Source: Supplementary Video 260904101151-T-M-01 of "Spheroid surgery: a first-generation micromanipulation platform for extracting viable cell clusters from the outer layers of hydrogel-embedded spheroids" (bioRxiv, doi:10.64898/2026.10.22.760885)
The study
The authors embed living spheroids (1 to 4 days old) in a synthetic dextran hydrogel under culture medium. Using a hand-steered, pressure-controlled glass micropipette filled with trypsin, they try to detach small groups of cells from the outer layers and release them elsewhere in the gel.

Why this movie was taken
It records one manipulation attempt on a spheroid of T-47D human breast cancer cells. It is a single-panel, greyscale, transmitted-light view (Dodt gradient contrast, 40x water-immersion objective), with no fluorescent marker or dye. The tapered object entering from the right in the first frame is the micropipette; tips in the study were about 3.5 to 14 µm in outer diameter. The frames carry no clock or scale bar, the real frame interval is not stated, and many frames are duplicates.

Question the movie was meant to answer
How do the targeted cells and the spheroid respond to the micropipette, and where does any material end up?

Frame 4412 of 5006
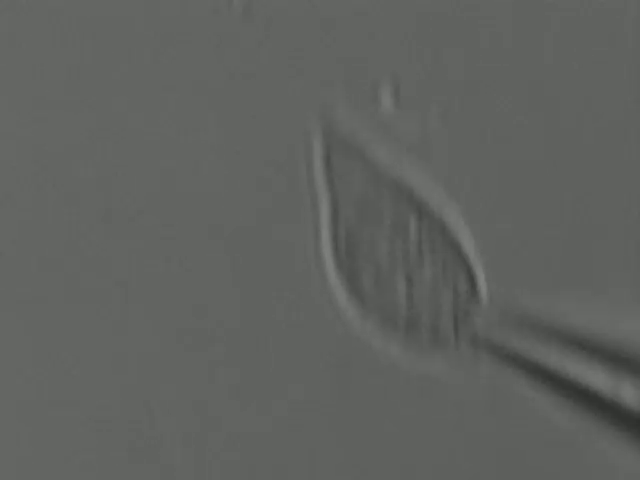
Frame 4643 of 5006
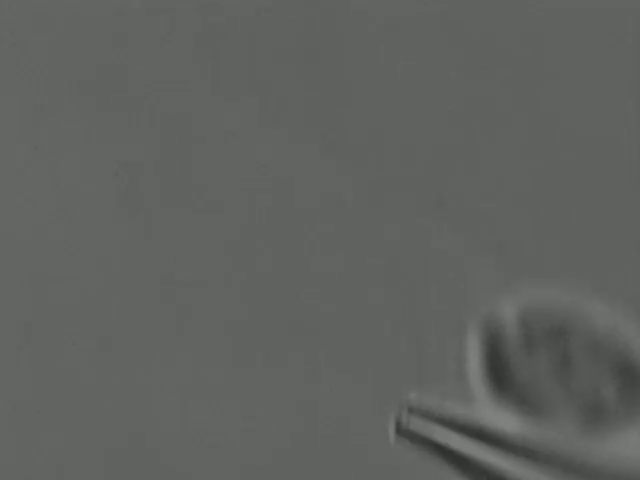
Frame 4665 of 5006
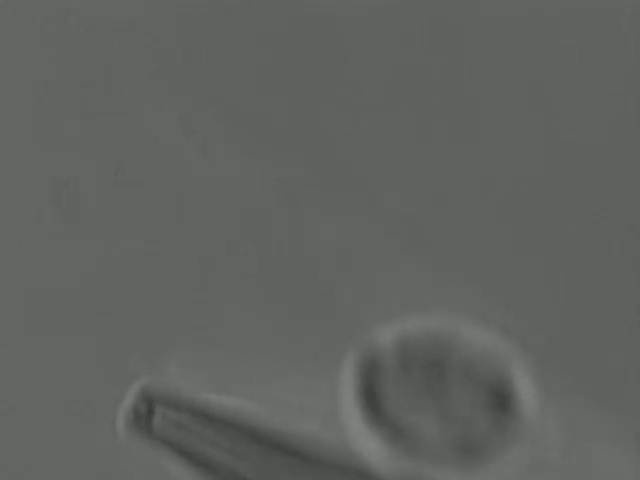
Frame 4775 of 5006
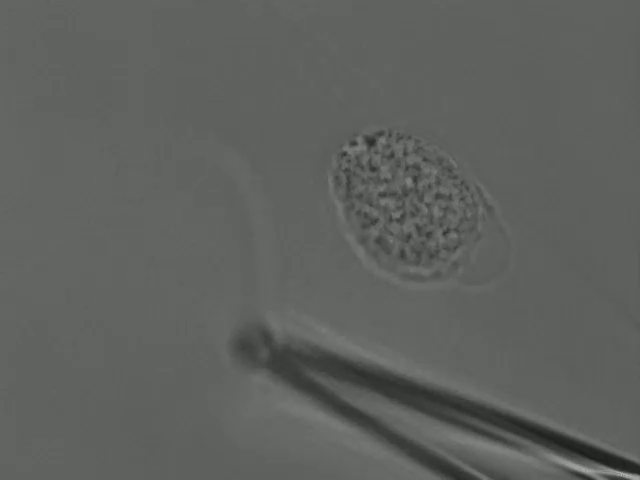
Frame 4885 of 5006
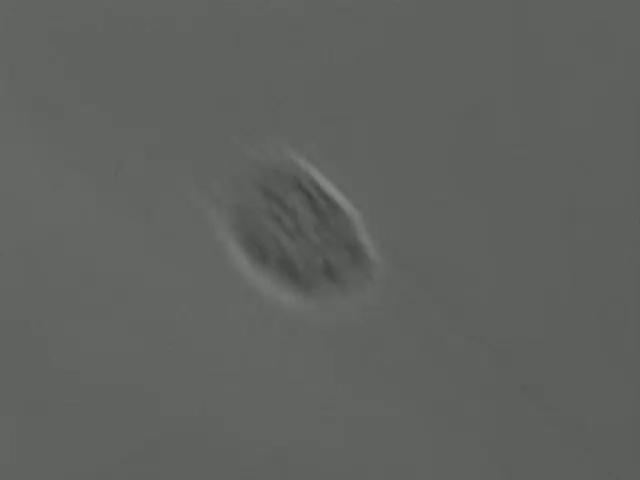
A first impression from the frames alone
A clear body turns into a compact granular ball with an empty, thin-walled sac beside it. Seen: the body is a smooth, pale dome at 4272 and leaf-shaped at 4412. At 4556 it is a dense, coarsely granular sphere joined to a clear, spindle-shaped, thin-walled sleeve. Inference: the cell's contents may have contracted away from an overstretched membrane, separating organelle-rich cytoplasm from nearly empty membrane. Alternatively the body was two cells, and the sleeve is the ghost of a lysed partner beside a survivor. The notes treat the sleeve as a cone of one cell's membrane. The two-cell reading would change both the count and the injury. Defocus and motion blur at 4272 and 4412 can hide granules, so the texture change is less secure than the sleeve.

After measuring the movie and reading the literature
Pulled tumour cell body leaves an empty sleeve
In one pulling event, the grainy contents of a body taken from a breast tumour spheroid gathered near the pipette while its rear end stayed snagged, leaving a clear tapered sleeve that may be stretched cell surface or a pocket torn in the gel.

This is one event in one movie, without any dye; none of five other movies opened repeats it at the sampling used. The tests that would settle the cause (membrane and cytosol dyes, DRAQ7, z-stacks) cannot be run.

The last large body pulled from this T-47D spheroid does end as a granular ball beside a clear tapered sleeve, but it does not start as a clear body. The smooth dome quoted at 4272 lies in blurred frames. In sharp frames at 4330 and 4348 granules already occupy most of one smooth outline, with no septum or second body seen. What changes is where the granules are.

From 4402 the pointed rear stays within about 18 µm of itself relative to a gel particle, while the pipette retreats. The distance from pointed end to pipette grows from 46.5 to 86.5 µm. Texture in the middle of the cone drops to about 1 grey level by 4483, against 6-7 in the ball; the granular part covers about 730 µm2 of an outline of about 1150 (hand outlines). No bright border separates granules from cone at 4438-4483. By 4492-4501 the ball has its own closed border, then moves off, leaving the cone. Meanwhile one flank turns ragged, specks appear and a clear bleb swells.

The mechanism is inference. I favour stretch injury at about 50%: rear snagged, front held, organelle-rich contents gathered, surface sheath left behind. The missing border until 4483 and the cell-like contrast of the cone walls favour it. Against it, the sleeve interior is almost gel grey, its walls are half as strong as the ball's from the start, and the ball's area rises again from 726 to 815 µm2. A pocket torn in the gel is therefore a serious rival (33%); the authors mention capillary tunnels in the gel. The two-cell reading is weaker (10%), because the clear zone grows out of a body that was granular, yet the unit may hold more than one cell.

A tapered body in T_D_01_01 kept granules to its tip, so tapering alone need not make a sleeve.

The paper logs this attempt as a success without viability dye and mentions no sleeve. It reports membrane damage in pipette-contacted cells in several experiments, and both T-47D single-cell extractions DRAQ7-positive at first imaging. Membrane separation and blebbing under a pipette are known; only the geometry is new. The practical point: this unit, scored as placed, had been visibly stretched and probably injured, and its viability was not tested.

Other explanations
1. Gel pocket or wake torn by dragging, from which the cell withdrew: about 33%. For: near-gel interior, weak walls, snagged tip and corner, and the paper mentions tunnels left in the gel by the capillary. Against: no rim at the granule front until after 4483, and a cell-like halo sign; an oblique front could hide a rim, and no known gel pocket was measured as a control.
2. Two cells, the sleeve being a lysed partner's ghost: about 10%. For: the log allows 1-3 cells with boundaries not visible. Against: no septum or second body seen at 4330-4402, and the clear zone grows as granules leave.
3. Focus or motion artefact or other: about 7%. It explains most of the 'clear dome' at 4272, but the sleeve is present in many sharp frames.

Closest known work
Nearest opened: PMC4255193. Micropipette suction detaches membrane from actin cortex and forms a bleb; trypsin-detached stem cells also bleb and recover. Same: a pipette separates membrane from cell contents. Different, and all that is left as new: a body snagged in gel, drawn into a cone, leaving a clear sleeve and a closed ball, seen once and without dye.
Not opened, search abstracts only: PMC7817837 (fluid cytoplasm in expanding blebs), PMC7617726 (migrasomes on retraction fibres), PMC10161044 (membrane rupture and repair).
Seven searches found no report of this geometry, limited to titles and abstracts of open PMC papers.

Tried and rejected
Granule agitation as a viability test: texture correlation 0.92-0.94 at 4546-4618 and 0.69-0.70 at 4447-4483, but the latter run drifts and real time is unknown with duplicated frames; inconclusive. Volume balance not pressed, as depth is unknown. Marker match at 4510 rejected (score 0.75). Following the sleeve after 4618 failed because focus changes. Grey level alone cannot settle the sleeve's contents, since bleb and sleeve differ in focus.

